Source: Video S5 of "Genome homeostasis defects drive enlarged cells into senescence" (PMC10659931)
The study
The authors hold cultured human cells in G1 with the Cdk4/6 inhibitor palbociclib, let them keep growing or restrict their growth, then remove the drug to test how cell size affects later proliferation.

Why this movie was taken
It is one of a set comparing enlarged and size-constrained cells, with control or p53 siRNA. Here hTERT-RPE1 FUCCI cells were seeded sparsely, kept in 1 µM palbociclib for 6 days so that they became enlarged, re-seeded in palbociclib for about 24 h with siRNA against p53, then washed and filmed immediately in fresh medium. Magenta is mCherry-Cdt1(30–120), a nuclear reporter of G1; green is mAG1-geminin(1–110), which accumulates after cell-cycle entry, through S, G2 and into mitosis. Fluorescence is overlaid on brightfield; single field, 20x objective. Images were taken every 5–6 min; the experiments ran for 48 h, but no clock or scale bar is printed and the exact span of this file is unsure.

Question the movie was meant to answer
How do enlarged cells with reduced p53 behave, in cell-cycle state and in any divisions, once the arresting drug is removed?

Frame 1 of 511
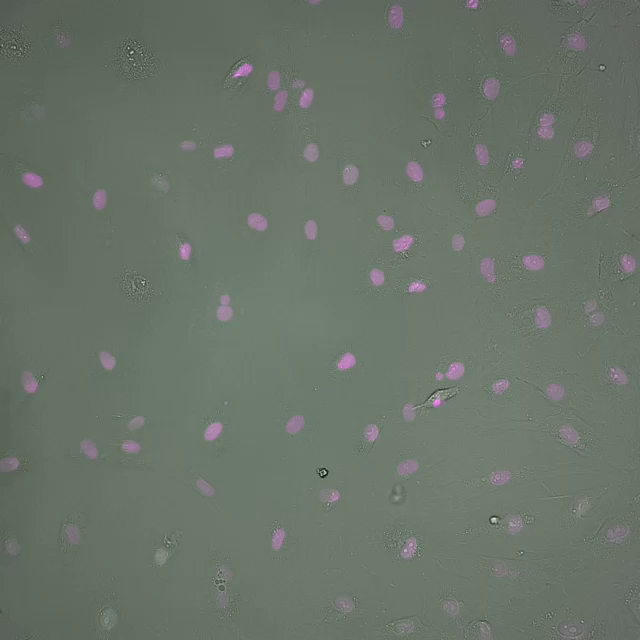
These RPE1 cells are still held in G1 at the moment the brake comes off. Palbociclib blocks Cdk4/6, so Rb stays underphosphorylated and keeps E2F from switching on the S-phase genes, while biosynthesis goes on and the cells enlarge without dividing. The FUCCI pair reads this out. In G1, APC/C-Cdh1 destroys the geminin reporter while the Cdt1 reporter builds up; at S-phase entry, APC/C-Cdh1 is inactivated and SCF-Skp2 degrades Cdt1, so the nuclei swap markers.

Nearly every nucleus carries the Cdt1 reporter and almost none shows convincing geminin, as expected for a G1 arrest. A few pale nuclei have little Cdt1 signal; they may be low expressors or cells already leaving G1. Nuclei lie far apart, and where edges or fibres are visible the cells are broad and very flat, consistent with overgrowth. One narrow, spindle-shaped cell stands out. Several nuclei are paired or have a small satellite, suggesting that some cells were already binucleate or had nuclear defects before release.

In other work, overgrown cells activate p53 and p21, which can hold them out of the cycle. With p53 depleted, the test is whether these cells enter S phase, and whether they can then divide properly.

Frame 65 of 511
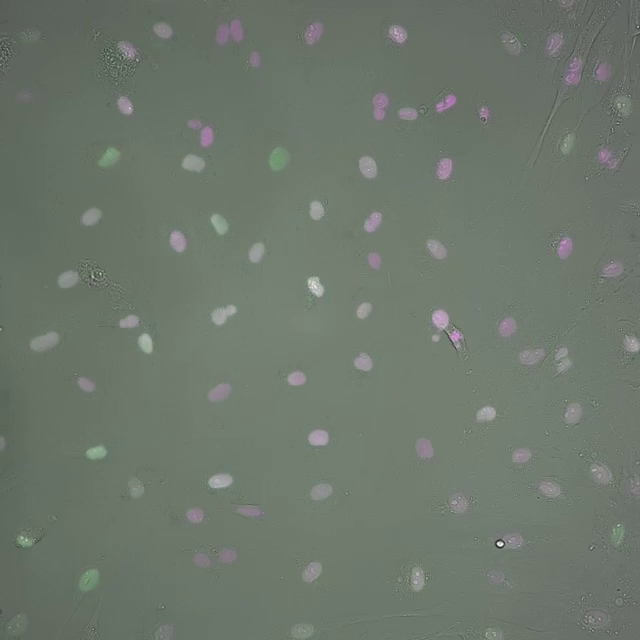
Release from palbociclib is letting many of these enlarged cells leave G1, each on its own schedule. Over roughly 5–6 hours, most nuclei barely changed at first; then many gained geminin reporter while still holding Cdt1, and they now appear pale with both markers. A smaller group is mainly geminin-positive, having probably entered S phase. The overlap fits APC/C-Cdh1 shutting off before SCF-Skp2 has cleared the Cdt1 reporter. Underneath, restored Cdk4/6 activity is probably phosphorylating Rb and freeing E2F to drive cyclin E and Emi1; the early lag would be the time this takes.

Some pale nuclei from the start turned geminin-positive first, which favours the idea that they were already leaving G1. One nucleus with a satellite changed in step with it, as expected if both share a cytoplasm, so abnormal nuclear shape does not prevent entry. Other cells, including the spindle-shaped one, remain Cdt1-positive. I see no divisions yet. Low p53, and so low p21, may ease entry, but that needs the control movie.

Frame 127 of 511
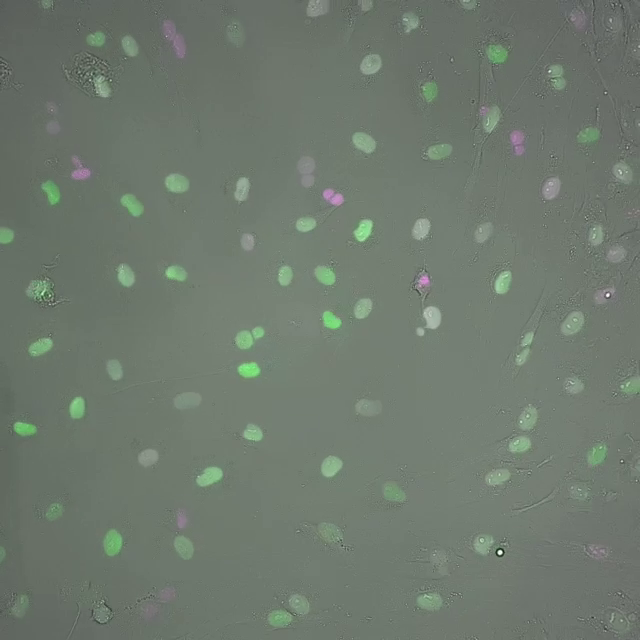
Most of these enlarged cells have now crossed into the cycle, and the fastest has already divided. Over about another 5–6 hours, nuclei shifted steadily from double-positive to mainly geminin-positive, supporting the earlier idea that the overlap was a transition rather than a stall. APC/C-Cdh1 has probably stayed off while SCF-Skp2 cleared the Cdt1 reporter during S phase. Later starters remain pale, so entry is still spread over hours.

The forerunner, in the upper left, spilled geminin from its nucleus into the cytoplasm about 8–10 hours after release, as expected at nuclear envelope breakdown. It drew in to a teardrop, swallowed its long tail, and about an hour later cleaved in two; both halves lost geminin and flattened within 40–50 minutes. A cell so early was probably already close to S phase at washout. A lower-left cell also released geminin and contracted, then shrank to a small granular body, so its outcome is unclear.

The cells that still hold Cdt1 are notable for closely paired nuclei, several probably binucleate. Doubled genomes or extra centrosomes could slow G1 exit, perhaps through residual p53, though this is a guess and not absolute: the nucleus with a satellite and other pairs became geminin-positive together.

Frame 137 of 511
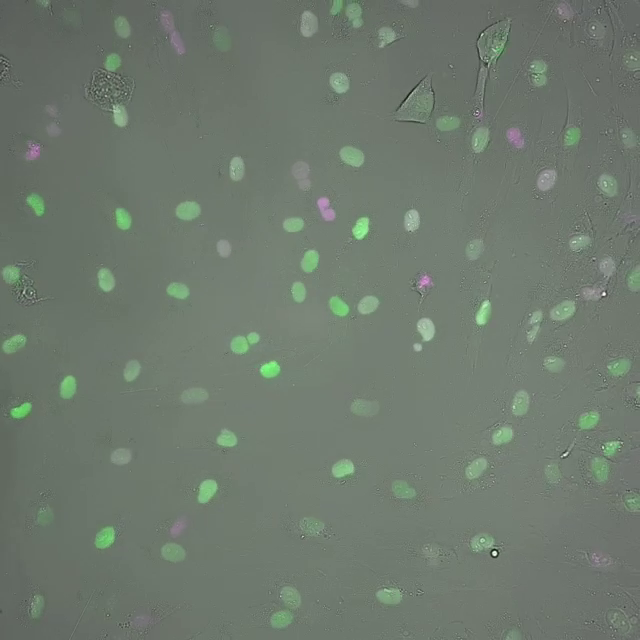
More of these enlarged cells are now entering mitosis, roughly 11 to 14 hours after release, opening the main wave after an earlier forerunner. In two neighbouring cells, the pioneers of this wave, geminin that had been confined to the nucleus spread through the cytoplasm within one or two images, and the nuclear outline vanished. One cell led and the other followed perhaps 15 minutes later. That abrupt change fits nuclear envelope breakdown, probably triggered by cyclin B-Cdk1. Both cells then pulled in their thin margins to become thicker, sharp-edged bodies, one triangular and one kite-shaped with a trailing stalk, consistent with loss of focal adhesions and rising cortical tension. Neither has yet become a sphere, perhaps because so broad a cell takes longer to retract. Retained geminin suggests APC/C is not yet fully active, so they are probably before anaphase.

Elsewhere, most nuclei stay geminin-positive, presumably in S or G2, while the spindle-shaped cell and several paired nuclei still hold Cdt1. I see no new division over these 50–60 minutes.

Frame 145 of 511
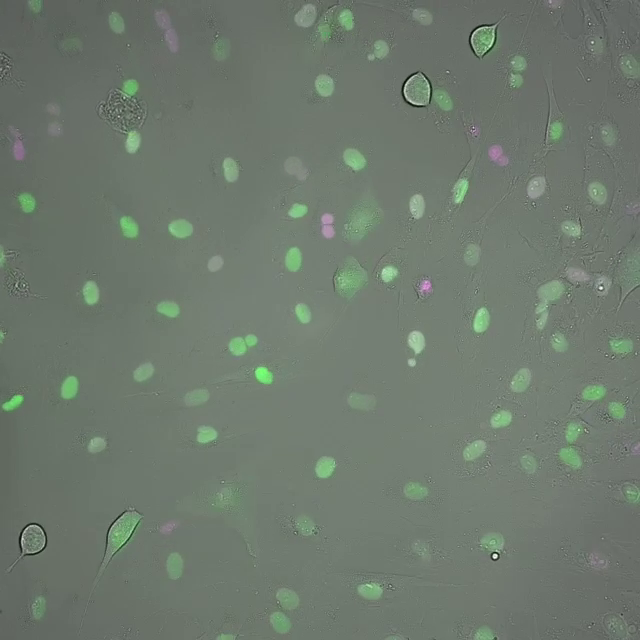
Mitotic entry is now spreading through the population. Within about 40–50 minutes, at least five more cells released geminin from the nucleus into the cytoplasm: two near the centre almost together, two in the lower left and one at the right edge. Most had bright nuclei, supporting bright geminin as a rough sign of being further along, though the brightest nucleus is still intact and one dim cell in the lower left also rounded up, within about 15–20 minutes.

The two pioneers show that rounding can lag well behind envelope breakdown. The triangular cell stayed angular for much of the interval, then quickly became nearly spherical, while its neighbour is a teardrop with a retraction fibre. A thin, spread cell probably needs longer to release its adhesions and build cortical tension. Neither has divided some 45 minutes or more after breakdown, longer than RPE1 cells usually need to reach anaphase; a spindle checkpoint delay is possible. The triangular cell's geminin has faded, perhaps through early APC/C activity, while its neighbour's persists. Several paired nuclei still hold Cdt1.

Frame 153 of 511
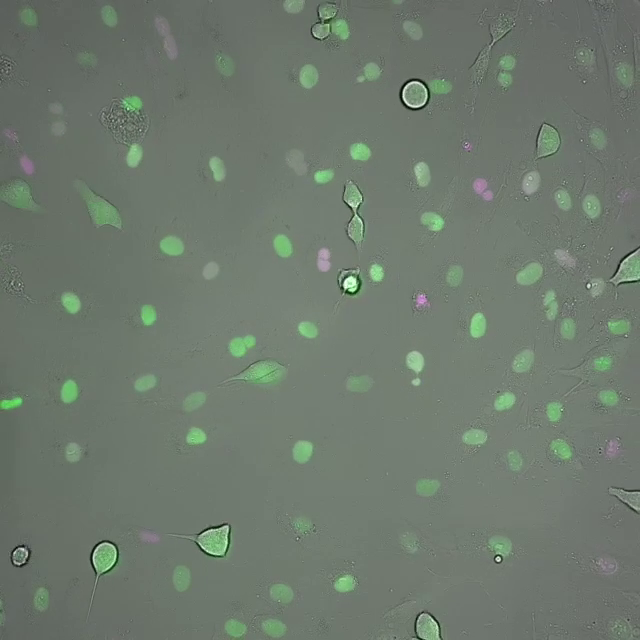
Some of these enlarged, p53-depleted cells can complete division, but outcomes are diverging. Over about 40–50 minutes, the teardrop pioneer cleaved into two daughters that lost geminin and began respreading, as expected once APC/C is active. A cell at the top also split, only about 30–40 minutes after releasing its geminin. The upper central cell elongated and is now furrowing without having fully rounded, so complete rounding is not required for the cleavage ring to constrict.

The triangular pioneer has become spherical yet remains undivided after about 90 minutes, supporting a delay. Because its neighbour divided first, its early geminin fading did not signal imminent anaphase.

The lower central cell rounded, then within one image became a dense, bright body with a thin flap of cytoplasm beside it. That could be an uneven cleavage in which one side flattens first, or death in mitosis; one image cannot decide. The dim lower-left cell broke into lobes and shrank, so its earlier rounding may have been death rather than normal mitosis.

Entry continues: the brightest nucleus and several others have now released geminin into the cytoplasm. Several paired nuclei still hold Cdt1.

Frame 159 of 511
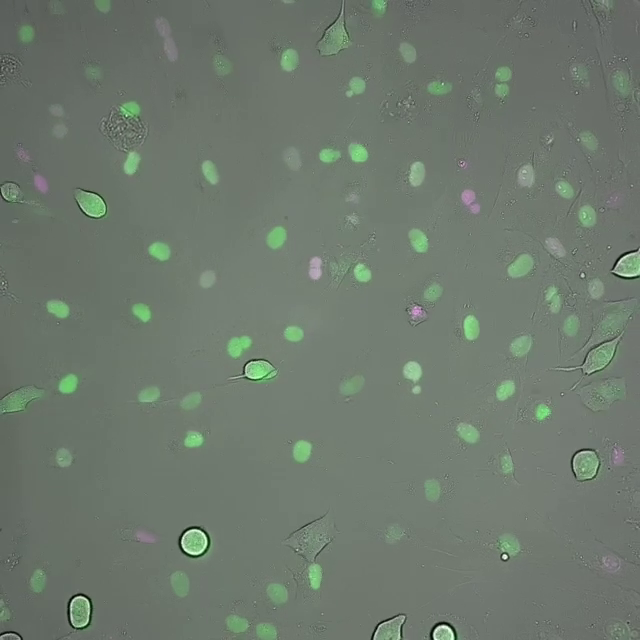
These enlarged, p53-depleted cells are entering mitosis in larger numbers, but not all leave it as two daughters. Over roughly 30–40 minutes, the upper central cell finished cleaving, and both daughters flattened within a few images. The kite-shaped cell at upper right furrowed soon after incomplete rounding, and its halves respread one after the other, with little geminin left.

The spherical pioneer had a different outcome. It lost its smooth outline, then within about 15 minutes sank into one granular patch without a furrow. That fits mitotic exit without cytokinesis, probably slippage after a delay of about two hours, which would leave its doubled genome undivided; because no nucleus reappears in the patch yet, lysis is also possible. The lower central cell's dense body relaxed over about 15–20 minutes into a flat, geminin-poor patch, so it left mitosis and respread rather than shrinking away; whether it formed one product or two is not yet clear.

At least five more cells released geminin into the cytoplasm, notably on the right, while those in lower left completed rounding. Paired Cdt1-positive nuclei remain in G1.

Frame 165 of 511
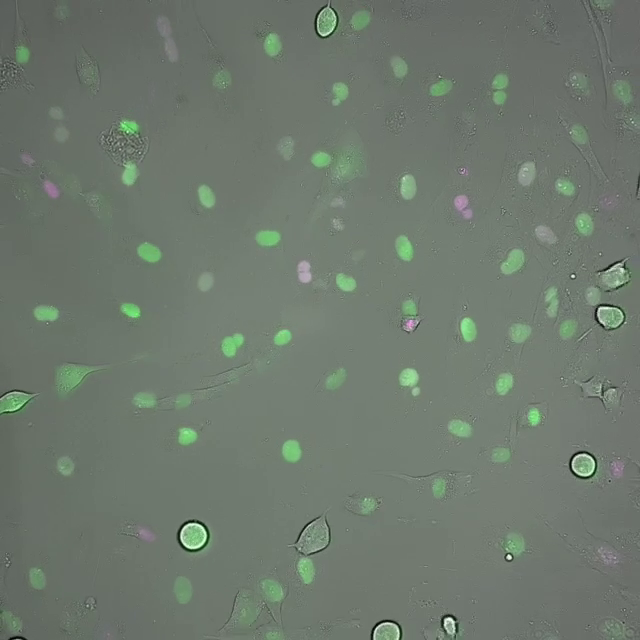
Mitosis is now flowing in both directions, and more enlarged, p53-depleted cells are managing to divide. Over about 30–35 minutes, the teardrop at upper left, the oval cell at lower left and the stalked central cell each cleaved. Cleavage took about one or two images, with flattening and geminin loss soon after, as expected when APC/C activity rises and Cdk1 activity falls. The central pair respread unevenly, one side while its partner was still rounded. The flattened patch left by the dense-cored central cell has resolved into two pale nuclei moving apart, so that cell probably divided after all. A broad cell at right contracted and split about 30–35 minutes after releasing its geminin without first becoming a sphere, further evidence that full rounding is dispensable.

Others are less tidy: the bottom cell elongated and pinched in the middle, then its halves bubbled and one flattened before the other, an uneven cleavage that may or may not leave two viable daughters. The lower-left sphere remains undivided, consistent with a checkpoint delay.

Entry continues. One of two adjacent upper-central nuclei released its geminin while its partner kept it, so they probably belong to separate cells. Another released geminin at left. The paired Cdt1-positive nuclei remain in G1.

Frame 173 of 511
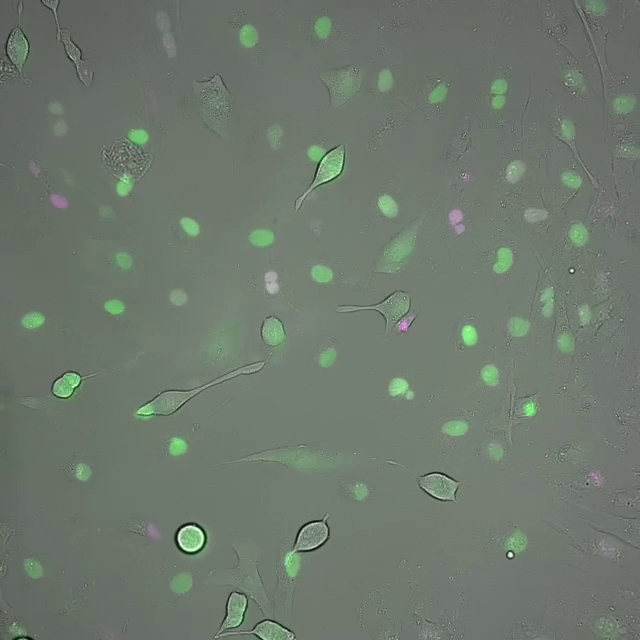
Mitotic entry is accelerating, and it now includes cells with abnormal nuclei. Over about 40–50 minutes, at least eight more cells dispersed nuclear geminin into the cytoplasm. One central pair of nuclei emptied together into a single cloud, so this was probably a binucleate cell whose shared cytoplasm let cyclin B-Cdk1 break both envelopes at once. An upper-central cell with a lobed nucleus also entered. In other work, p53 restrains cycling after failed cytokinesis, so its depletion may help here; two genomes and extra centrosomes would raise the risk of a multipolar spindle.

Many entrants are contracting into teardrops or stalked bodies as adhesions release. A top-left cell became two respreading bodies, and the teardrop at left rounded and is now furrowing. Several round cells on the right flattened, though I cannot count daughters reliably. The lower-left sphere remains undivided well over an hour after rounding, supporting a checkpoint delay.

The central Cdt1-positive pair has paled, suggesting that it too is beginning to leave G1; the pair further right has not.

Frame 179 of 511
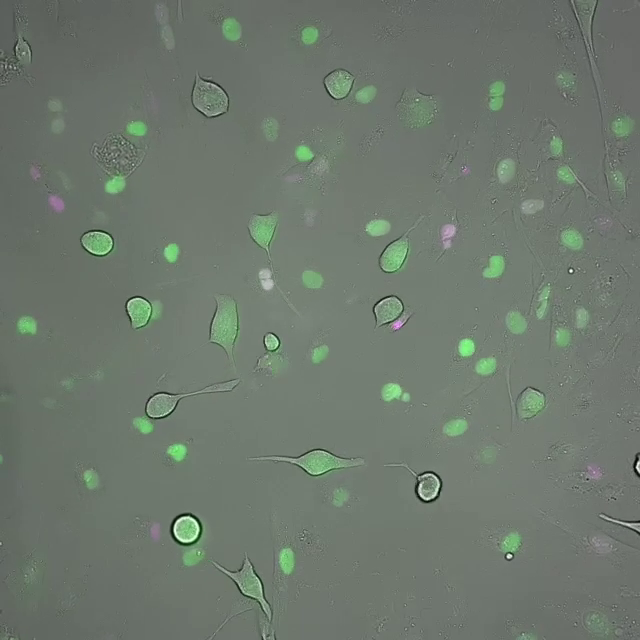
Enlarged, p53-depleted cells are still streaming into mitosis, and some newcomers round quickly. Over roughly 30–35 minutes at least six released geminin from the nucleus. Two neighbours on the left became compact within about 25 minutes, so slow rounding is not inevitable at this size; the central entrant is still triangular.

Exits remain mixed. The upper-central teardrop elongated, then flattened and lost most of its geminin within about 15 minutes, leaving two faint nuclear patches that suggest daughters. The top-left teardrop cleaved into two. A central cell abruptly split into a small round body and a larger, granular, flattened one. This could be unequal cytokinesis or one daughter respreading first. The lower-central teardrop, by contrast, sank into a granular patch without a visible furrow, as the triangular pioneer did, again fitting slippage or lysis.

The lower-left sphere stays geminin-rich and undivided roughly two hours after rounding, so APC/C probably remains restrained by the checkpoint. The spindle-shaped cell and the right-hand pair still hold Cdt1.

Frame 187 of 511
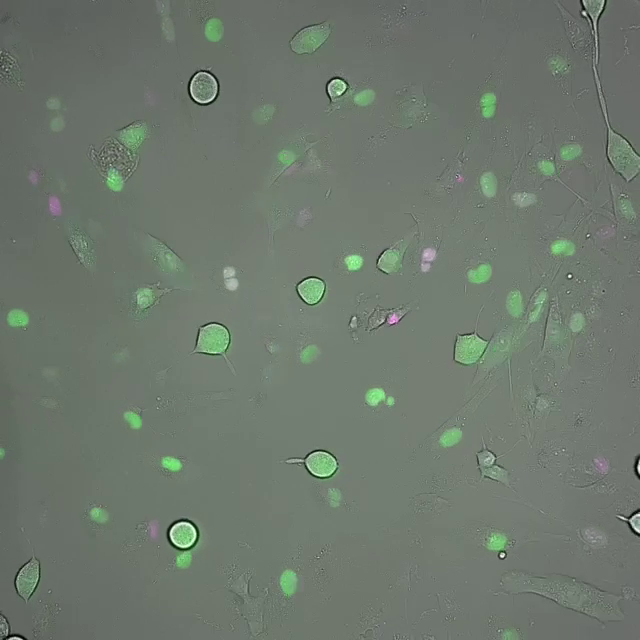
Mitotic exits now rival entries among these enlarged, p53-depleted cells. Over about 40–50 minutes, the triangular central cell, the bottom cell and the polygonal cell at right each cleaved in two, and their geminin faded as the products flattened. A dim lower-right cell split only about 25–30 minutes after releasing its geminin, so size does not always delay anaphase.

The small round product noted last time flattened within one or two images, favouring staggered respreading. The upper-central teardrop exited unevenly in the same way.

Others look less orderly. The cell beside the bright Cdt1-positive cell became lobed, collapsed around a dense core, then flattened into ragged patches; chaotic cytokinesis or death both fit. The two left neighbours became irregular and flattened without a furrow I can resolve.

At least six more cells dispersed geminin, and one central entrant rounded within about 35 minutes. The lower-left sphere remains geminin-rich, supporting prolonged checkpoint arrest; the central pair still carries both markers.

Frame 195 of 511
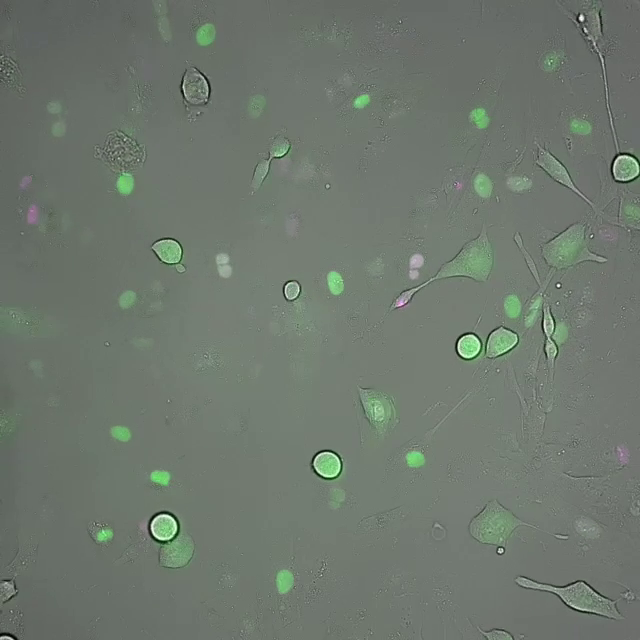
Mitotic entry continues among these enlarged, p53-depleted cells, and now probably includes the nucleus with a satellite. Its geminin abruptly spread through the cytoplasm as the cell drew in, so a micronucleated cell can reach envelope breakdown. At least six others released geminin, mainly on the right and along the left side.

Some mitoses are efficient. An upper-central cell contracted to a teardrop and cleaved only about 30–35 minutes after geminin release; the top and lower-left cells and a slender right-hand cell also split in two.

Others exit abnormally. The polygonal cell left of centre flattened and lost its geminin within about 15 minutes without a visible furrow, favouring slippage over cytokinesis. The central round cell became lobed, leaving a small round body beside a faint flattened patch, which fits unequal cleavage or staggered respreading. A geminin-poor sphere near the top has begun to flatten, also undivided.

The lower-left sphere stays geminin-rich after more than three hours, strengthening the case for checkpoint arrest. The right-hand pair remains Cdt1-positive.

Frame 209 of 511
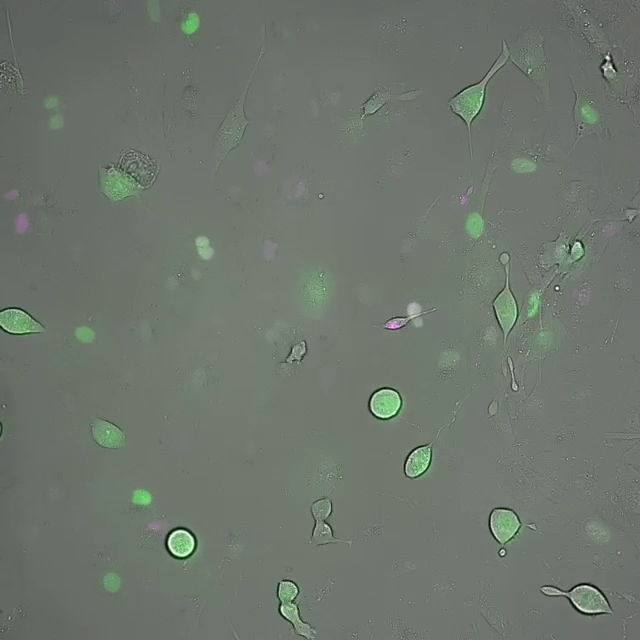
These enlarged, p53-depleted cells keep entering mitosis, but over about 70–85 minutes many exits produced no clear pair of daughters. Two adjacent contracted cells at right flattened within one or two images without a furrow, and each re-formed a single pale nucleus that still holds geminin. The lower-central sphere briefly bulged, then sank within about 15 minutes into a diffuse, faintly geminin-positive patch, and the triangular cell beside the spindle-shaped one rounded partly, then flattened, again without a furrow. Nuclei that re-form undivided point to slippage, at least in the right-hand pair of cells; lysis remains possible in the others. A central polygon fragmented around a dense core and lost its geminin, probably dying or dividing chaotically. The lower-left sphere stays geminin-rich after more than four hours.

Division still works in some: the bottom cell cleaved in two, and a lower-central cell whose paired nuclei emptied together is now furrowing about 50 minutes later. If it was binucleate, clustering of extra centrosomes may have preserved two poles.

The right-hand Cdt1-positive pair has paled and the central pair now favours geminin, so their G1 exit was delayed rather than blocked. The spindle-shaped cell remains Cdt1-positive.

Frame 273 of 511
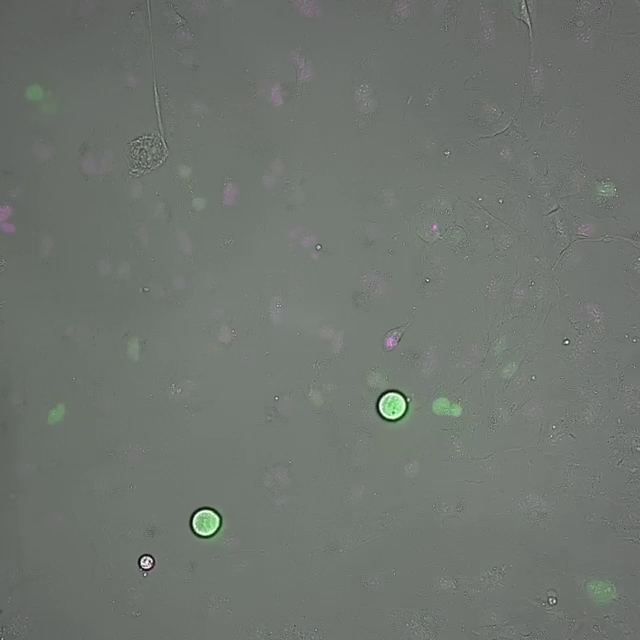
The mitotic wave is subsiding, and most of these enlarged, p53-depleted cells have returned to G1. Over about 5–6 hours, at least six contracted cells cleaved, mostly within the first 3 hours, and faint Cdt1-positive nuclei now dominate, as expected once APC/C-Cdh1 is active and Skp2 no longer clears Cdt1. Many nuclei lie in tight pairs, which can arise in two ways. One central cell stayed contracted for about two hours, flattened without a furrow, then re-formed two abutting nuclei, fitting a failed division; others are probably sisters.

Two spheres never exited. The lower-left one has stayed rounded and geminin-rich for more than nine hours, its central neighbour for at least five, fitting persistent checkpoint restraint of APC/C.

Delayed starters can still divide: the formerly central pair, slow to leave G1, emptied geminin into one cytoplasm and about an hour later furrowed into two halves, with granular material caught between them and small pale nuclei either side. The formerly right-hand pair, now beside the central sphere, is geminin-dominant. Next to the lower-left sphere, a cell still carrying Cdt1 blebbed and shrank to a small dense body, probably apoptosis from G1. The spindle-shaped cell shortened but remains Cdt1-positive.

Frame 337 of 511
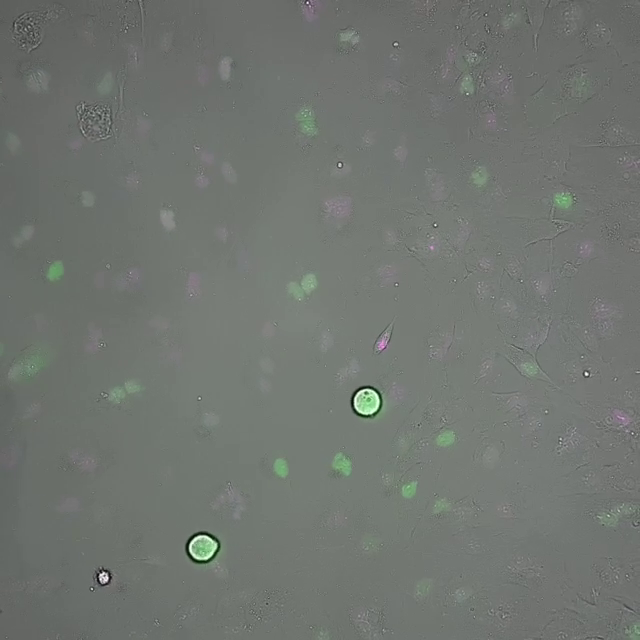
Some of these enlarged, p53-depleted cells are probably starting a second cycle. Over about 5–6 hours, several faint or Cdt1-positive nuclei became pale and then geminin-rich, especially below the central sphere, as expected when APC/C-Cdh1 is switched off again. Several are closely paired or lobed. If they came from failed divisions, reduced p53 may be letting doubled genomes cycle, but some could be late starters in their first cycle.

The delayed pair beside the central sphere brightened for hours, then emptied into one contracted, leaf-shaped cell that cleaved into two about 40–50 minutes later; both halves flattened and lost geminin, leaving two faint nuclei. A cell with two nuclei, and probably a doubled genome, can therefore still make a two-way division promptly. A bright nucleus at the left edge has just dispersed its geminin, probably entering mitosis.

Failure also continues. A geminin-poor sphere near the top stayed round for at least 3 hours, wrinkled, and sank into a granular patch without a resolved pair of daughters, fitting slippage or death. Both older spheres still hold geminin, the lower-left one now for about 15 hours or more. The central one contains dark, vacuole-like inclusions, so a failing cell that has lost proteolysis could also explain retained geminin. The spindle-shaped cell remains Cdt1-positive.

